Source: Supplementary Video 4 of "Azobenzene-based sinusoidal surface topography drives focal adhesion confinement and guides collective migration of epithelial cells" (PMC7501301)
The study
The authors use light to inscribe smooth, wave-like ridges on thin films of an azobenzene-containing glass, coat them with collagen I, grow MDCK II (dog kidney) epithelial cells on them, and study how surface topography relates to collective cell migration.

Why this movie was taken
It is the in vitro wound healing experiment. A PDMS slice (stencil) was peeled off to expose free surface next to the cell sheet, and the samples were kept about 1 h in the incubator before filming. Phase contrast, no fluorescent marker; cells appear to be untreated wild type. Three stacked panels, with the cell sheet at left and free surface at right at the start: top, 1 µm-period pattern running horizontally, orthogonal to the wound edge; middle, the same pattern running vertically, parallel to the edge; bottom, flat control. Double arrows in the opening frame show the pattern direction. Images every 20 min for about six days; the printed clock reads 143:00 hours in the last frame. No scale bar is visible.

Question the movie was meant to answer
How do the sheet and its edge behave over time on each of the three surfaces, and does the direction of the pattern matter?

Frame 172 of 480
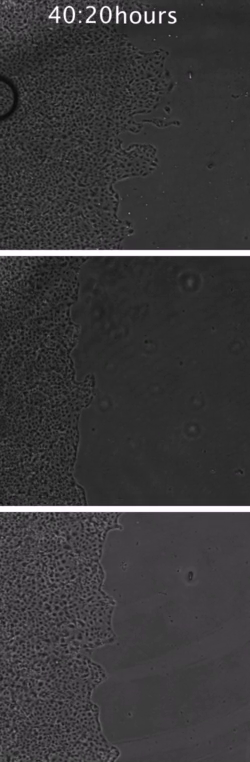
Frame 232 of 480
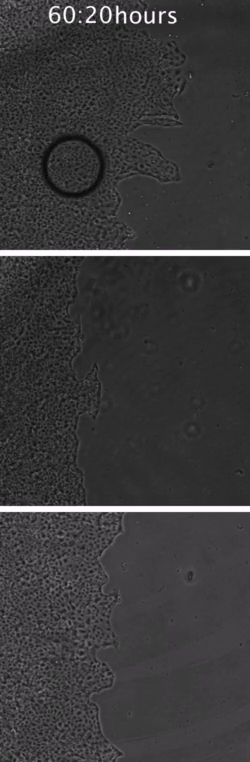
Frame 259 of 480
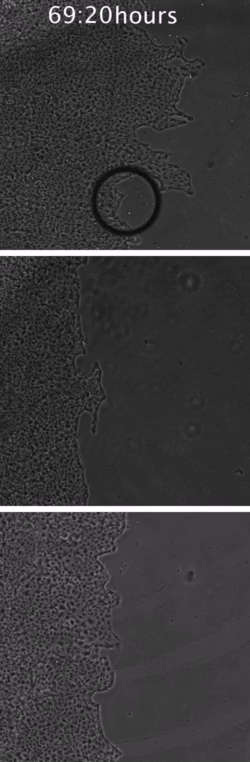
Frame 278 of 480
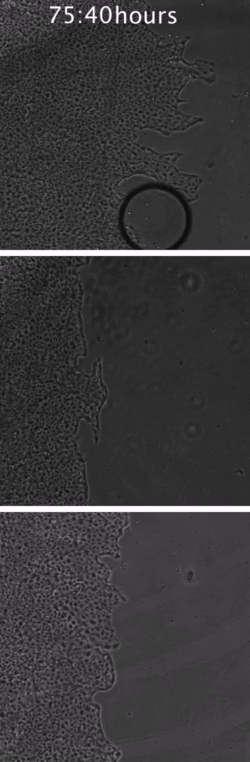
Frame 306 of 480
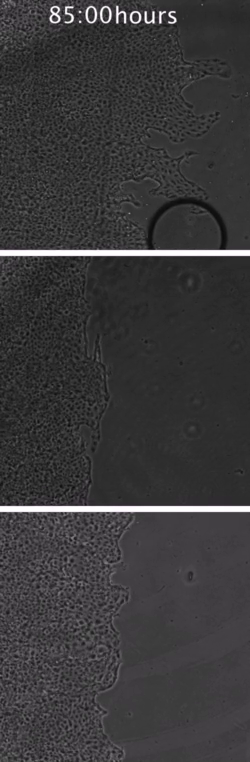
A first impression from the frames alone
Concave margins stay almost fixed for days, then vanish by bridging across their mouths. Seen: finger tips keep extending while the concave bases between them hardly move (about 30-90 h or longer). The deep bay is later bridged across its mouth near 117 h, pinched in two near 120 h and gone by about 123 h. Established: contractile actin cables can brace concave epithelial edges, yet purse strings usually help close gaps. Inference: bays wait for lateral contact between flanking fingers, perhaps because their bases must crawl with weak leaders or against a cable. Traction along the ridges should in principle help a bay base move outward, so its stall is not explained by ridge direction alone.

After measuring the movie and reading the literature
Wound bays lag, then seal from the sides
On ridges pointing into a wound, four bays between fingers of kidney cells all closed partly by cells crossing sideways; early stalling matched a slowdown also seen on the other surfaces, and only one late bay was clearly slower than both, so a special brake on bays is unproven.

What could not be tested comes first: there is no actin, myosin or cutting experiment, and one field per surface. Whether a cable or weak leaders hold bays back is therefore open.

On ridges pointing into the wound, the sheet advances for a day and then forms fingers with bays between them. I counted four bays. Three (B, C, D) had bases that crept at about 1.3 um/h or less for many hours; the lower one, B, moved about 0.8 um/h over 46 h while the nearby finger tip moved about 4.6 um/h. The deep bay, A, did not stay fixed for days: it advanced at about 3.7 um/h after about 52 h. The bay that vanished near 117 h, C, is a later one, so two bays were joined in the first reading.

Does a bay stall more than an ordinary front? Against matched bands on the other two surfaces, B in its first 20 h was no slower than they were (4 of 6 parallel and 3 of 6 flat bands were as slow). A was faster than 31 of 32. D was slower than most parallel bands but ordinary for flat. C was slower than 11 of 11 parallel and 10 of 11 flat bands. So the slow stage that the paper calls jamming can account for the early stall of B, but not for C, which stood still while other fronts had sped up. Over its full 46 h, B was also slower than 6 of 6 parallel bands, which counts against a purely shared slowdown.

Local curvature did not give a general rule: it hardly predicted speed at 30-60 h, and concave edge was faster in the first day, as published for epithelial gaps. Movie 5 showed no lasting bay stall in 47 h.

Sideways closure is better supported. In 4 of 4 bays, cells crossed the mouth or sealed a pocket. C lost 85% of its area from 107 to 117 h, its mouth shutting while its base moved only 7 px. The first reading missed that cells arrive from the right at about 102 h and merge with the finger tips; edge tissue then moves back leftward and the fingers widen. This precedes closure in C and in D's inner pocket, but A and B closed mostly before it, so it is not required and its causal role is untested.

The paper's kymographs and correlation plots do not separate bays from fingers. What remains is a modest spatial detail, with one bay, C, worth a test for a local brake.

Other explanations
1. Local brake on the bay base (contractile cable or weak leaders). For: C stood still for 11 h while parallel and flat fronts advanced at 4.8 and 4.2 um/h; D was slower than 9 of 11 parallel bands. Against: concave edge is not generally slow, and at 88-115 h the most concave orthogonal edge was faster than the most convex, 6.5 vs 1.45 um/h, though moving flanks inflate this; A moved faster than controls; no actin image. About 35% for C, 15% as a rule for bays. Mechanism untested.

2. Bays wait for contact between flanks. For: crossing cells in 4 of 4; C's base moved only from about 108 h, as its mouth narrowed, and D's rear edge jumped when a strand sealed its pocket. Against: A's base had advanced for about 35 h before crossing. Contact as the cause, about 25%; timing alone cannot tell it from general finger widening.

3. Film, collagen or debris defects. For: static texture before bay B is 1.61 against 0.86-1.04 elsewhere, and the last residue of C closed around a debris spot at (210,165). Against: C's stalled base lay about 27 px from that spot. About 15% for B; about 15% for delaying C's last residue.

4. Bubble: under 5% (B stalled before it came). 5. Segmentation artefact: under 3% for B, where the raw kymograph shows the stall.

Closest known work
PMC4510701, Gap geometry dictates epithelial closure efficiency (opened), nearest outside the source: in epithelial gaps, edges indented away from the gap advance faster by purse string, and tissue protruding into the gap halts until neighbours catch up. Same question of curvature and speed. Our edge at 6-30 h and rear-row catch-up at 85-100 h agree; bays B, C and D do not. Differences: small designed gaps, no ridges, hours not days.

PMC7501301 (source, opened): same movie; reports the slow stage and faster orthogonal closure; does not separate bays from fingers.

PMC12527913 (opened): convex edges crawl, concave edges use purse-string movement, also in natural colonies; different readout.

PMC4309897, PMC10482382, PMC5990758, PMC7591531 (abstracts only): cable-driven closure, cables at concave fronts, density and front speed, unjamming in MDCK II.

Left as new: the timing and side-to-side closure of long-lived bays between fingers on ridges, four bays in one field. Finger side-cable and epithelial-bridge papers known from memory were not found by search; leads only.

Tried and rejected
Rejected: one bay lasting from 30 to 123 h (A and C differ). Rejected: a general rule that concave edge is slow. Rejected: bubble as cause of B's stall. Withdrawn from my first version: 'bays move at the speed of the other fronts' as a general statement; the matched test supports it only for B's early window, with A faster and C slower. Caveats: one field per surface; edge points and bands are not independent; moving flanks inflate speeds at concave points; row windows pick up neighbouring bays late (A after 90 h); bubble spoils B at about 65 and 74 h; movie 5 segmentation follows bright halos.

